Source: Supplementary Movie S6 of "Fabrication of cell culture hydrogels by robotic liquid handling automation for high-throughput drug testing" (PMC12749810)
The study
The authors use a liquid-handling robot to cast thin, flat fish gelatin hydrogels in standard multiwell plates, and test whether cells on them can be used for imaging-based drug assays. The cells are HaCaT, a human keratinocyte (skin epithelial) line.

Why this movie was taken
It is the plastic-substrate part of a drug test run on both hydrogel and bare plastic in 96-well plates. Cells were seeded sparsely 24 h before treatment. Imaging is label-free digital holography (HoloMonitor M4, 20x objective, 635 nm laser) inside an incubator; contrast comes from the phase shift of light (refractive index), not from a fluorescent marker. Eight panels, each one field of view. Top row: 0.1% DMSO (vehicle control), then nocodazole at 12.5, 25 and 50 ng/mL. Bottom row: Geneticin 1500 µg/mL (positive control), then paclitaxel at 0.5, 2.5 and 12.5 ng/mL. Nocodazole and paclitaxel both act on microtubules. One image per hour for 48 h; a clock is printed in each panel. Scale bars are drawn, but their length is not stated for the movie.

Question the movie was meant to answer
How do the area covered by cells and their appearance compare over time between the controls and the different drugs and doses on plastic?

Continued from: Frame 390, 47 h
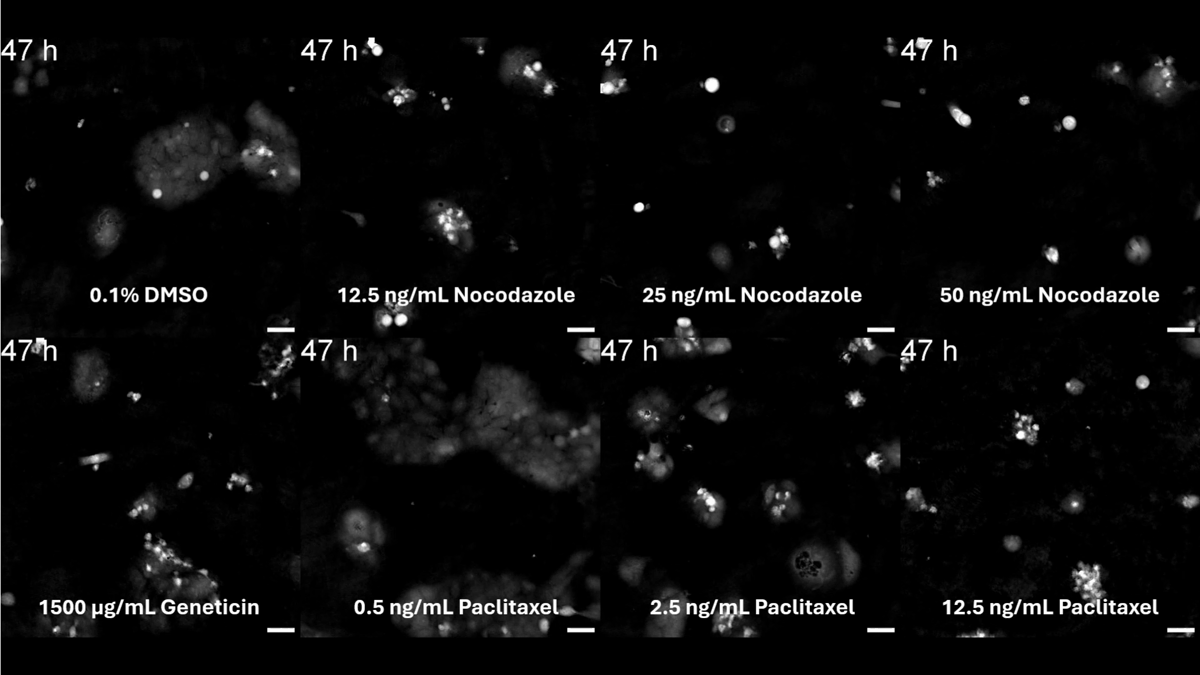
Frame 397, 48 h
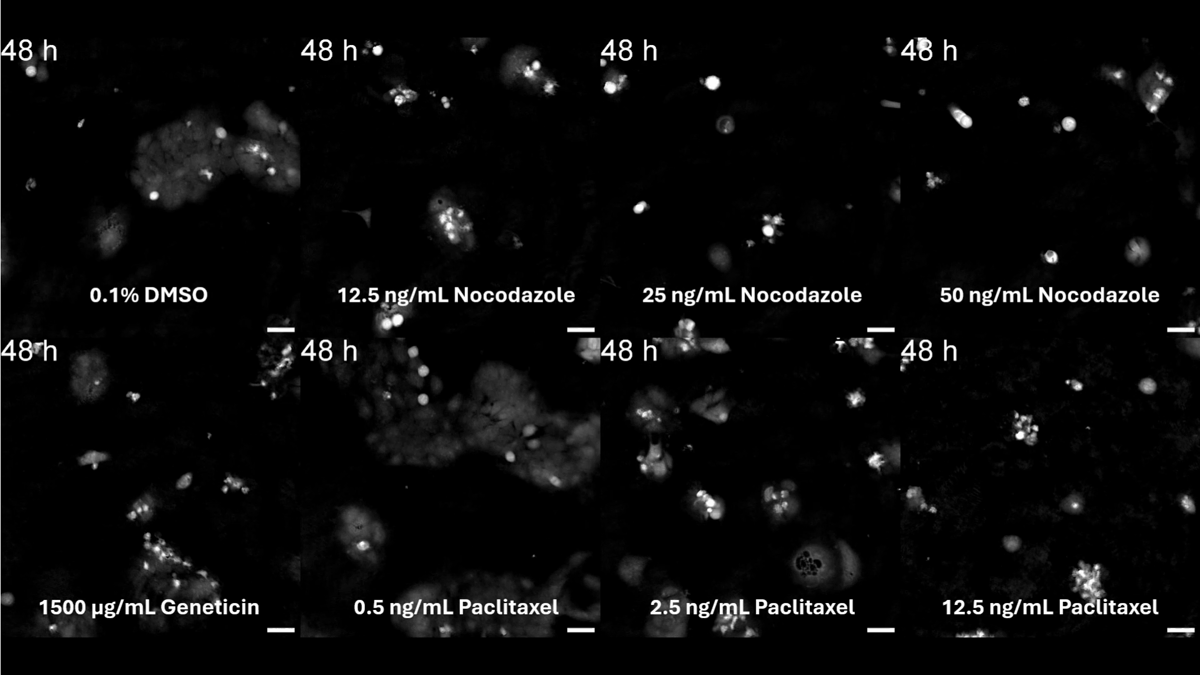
The populations end the 48 h with the same split: DMSO and 0.5 ng/mL paclitaxel cells keep dividing within growing islands, while higher doses leave sparse, mostly rounded or broken-up cells. At 0.5 ng/mL, several round bodies at the right edge flatten as at least three appear in the left island and four in the right, two of them adjacent and possibly daughters; their respreading lies beyond the movie. The DMSO islands join across a broader front, although one round body turns irregular and jagged remnants stay in the smaller island, so occasional death is likely there too.

At 12.5 ng/mL paclitaxel, the upper sphere flattens within an hour, so mitotic arrest now looks less likely than transient contraction, weak adhesion or a brief failed mitosis. Its neighbour, the disc that slipped out at 41 h, shrinks into a bright irregular body with a fragment beside it, so death about seven hours after slippage is likely. At 50 ng/mL nocodazole, an edge island draws into a polygon between its attached processes, consistent with adhesion under tension, and a spindle cell that kept its shape for 46 h now rounds at one end. At 25 ng/mL, a cluster becomes more lobed, consistent with blebbing, and a sphere round since 33 h elongates. A rod-like Geneticin cell broadens and loses thickness, but Geneticin islands gain no area, as expected if impaired translation blocks growth.

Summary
HaCaT cells cover plastic by adhering, spreading and dividing into cohesive islands. Each mitosis briefly rounds a cell, so covered area depends on how fast cells respread and whether they survive. All fields began sparse and stayed alike for the first hour. DMSO islands rounded collectively near 15–16 h and 32–36 h, mostly respread within hours, and had joined by 47–48 h, with occasional long roundings and deaths. Cells in 0.5 ng/mL paclitaxel also left mitosis promptly, and their islands fused by 45–48 h. In 12.5 ng/mL paclitaxel, islands had rounded into clusters by 12–16 h and loosened into small bodies from 19–23 h, consistent with checkpoint arrest followed by death. The 2.5 ng/mL cells were mixed, with delayed or failed division early and more break-up after 28 h. Nocodazole cells rounded, sometimes respread, or fragmented. Geneticin islands expanded little and fragmented more from 38–40 h, fitting failing translation, though a few cells in one island still rounded and reflattened to 45 h. Without DNA or death markers, arrest and death remain inferences.

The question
Largely, for these fields. From start to end, covered area grew about 4.4-fold in DMSO and four- to five-fold in 0.5 ng/mL paclitaxel, as cohesive, mostly flat islands that still left most of the field bare. Paclitaxel was graded: 2.5 ng/mL roughly doubled its cover with scattered flat and broken-up cells, and 12.5 ng/mL lost about 15% as flat islands became clusters. Nocodazole was graded as well: about 1.7-fold at 12.5 ng/mL, where some islands stayed spread, 1.1- to 1.2-fold at 25 and no net change at 50 ng/mL. Geneticin gained about 1.4-fold, mostly in the first day, then stopped. Cover alone misses fate, since a mitotic wave cut one DMSO island's flat area by about 40% for a few hours. One field per condition and unequal starting cells prevent statistical ranking, and hydrogel is not shown in this movie.

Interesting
First, the larger DMSO island rounds in waves about 17–18 h apart, with a few cells out of step at 20–24 h and scattered timing by 40 h. Its area doubled about every 18 h between 3 and 42 h, which independently fits that cycle. This could be clonal synchrony from a shared founder that gradually decays. I am fairly confident in the waves, less so in their cause, with only two islands followed. Lineage tracking with FUCCI and histone reporters would test it.

Second, paclitaxel cells seem to leave mitosis undivided in two ways. At 12.5 ng/mL two spheres flattened into single discs after about 12 and 16 h (32 and 41 h), with no loss of summed phase signal, as in slippage; one broke up seven hours later. At 2.5 ng/mL cells rounded for two to four hours and left through two or three lobes that closed into one cell (15, 22 and 37 h). One of these had nearly doubled its phase signal by its next rounding and collapsed at 46 h; another collapsed at 39 h. Failed cytokinesis, perhaps after multipolar division (often followed by partial cytokinesis failure in other cells, PMC10602348), is plausible at moderate confidence, since hourly frames can miss divisions. Cyclin B1 and histone imaging, then DNA content, would decide.

Third, a cell in 50 ng/mL nocodazole that left a rounded state at 12 h repeatedly rounds and elongates from 23 to 38 h. Contractility driven by GEF-H1 and RhoA could explain this, at low confidence from essentially one cell. Faster imaging with a RhoA biosensor, and ROCK inhibition or GEF-H1 knockdown, would test it.

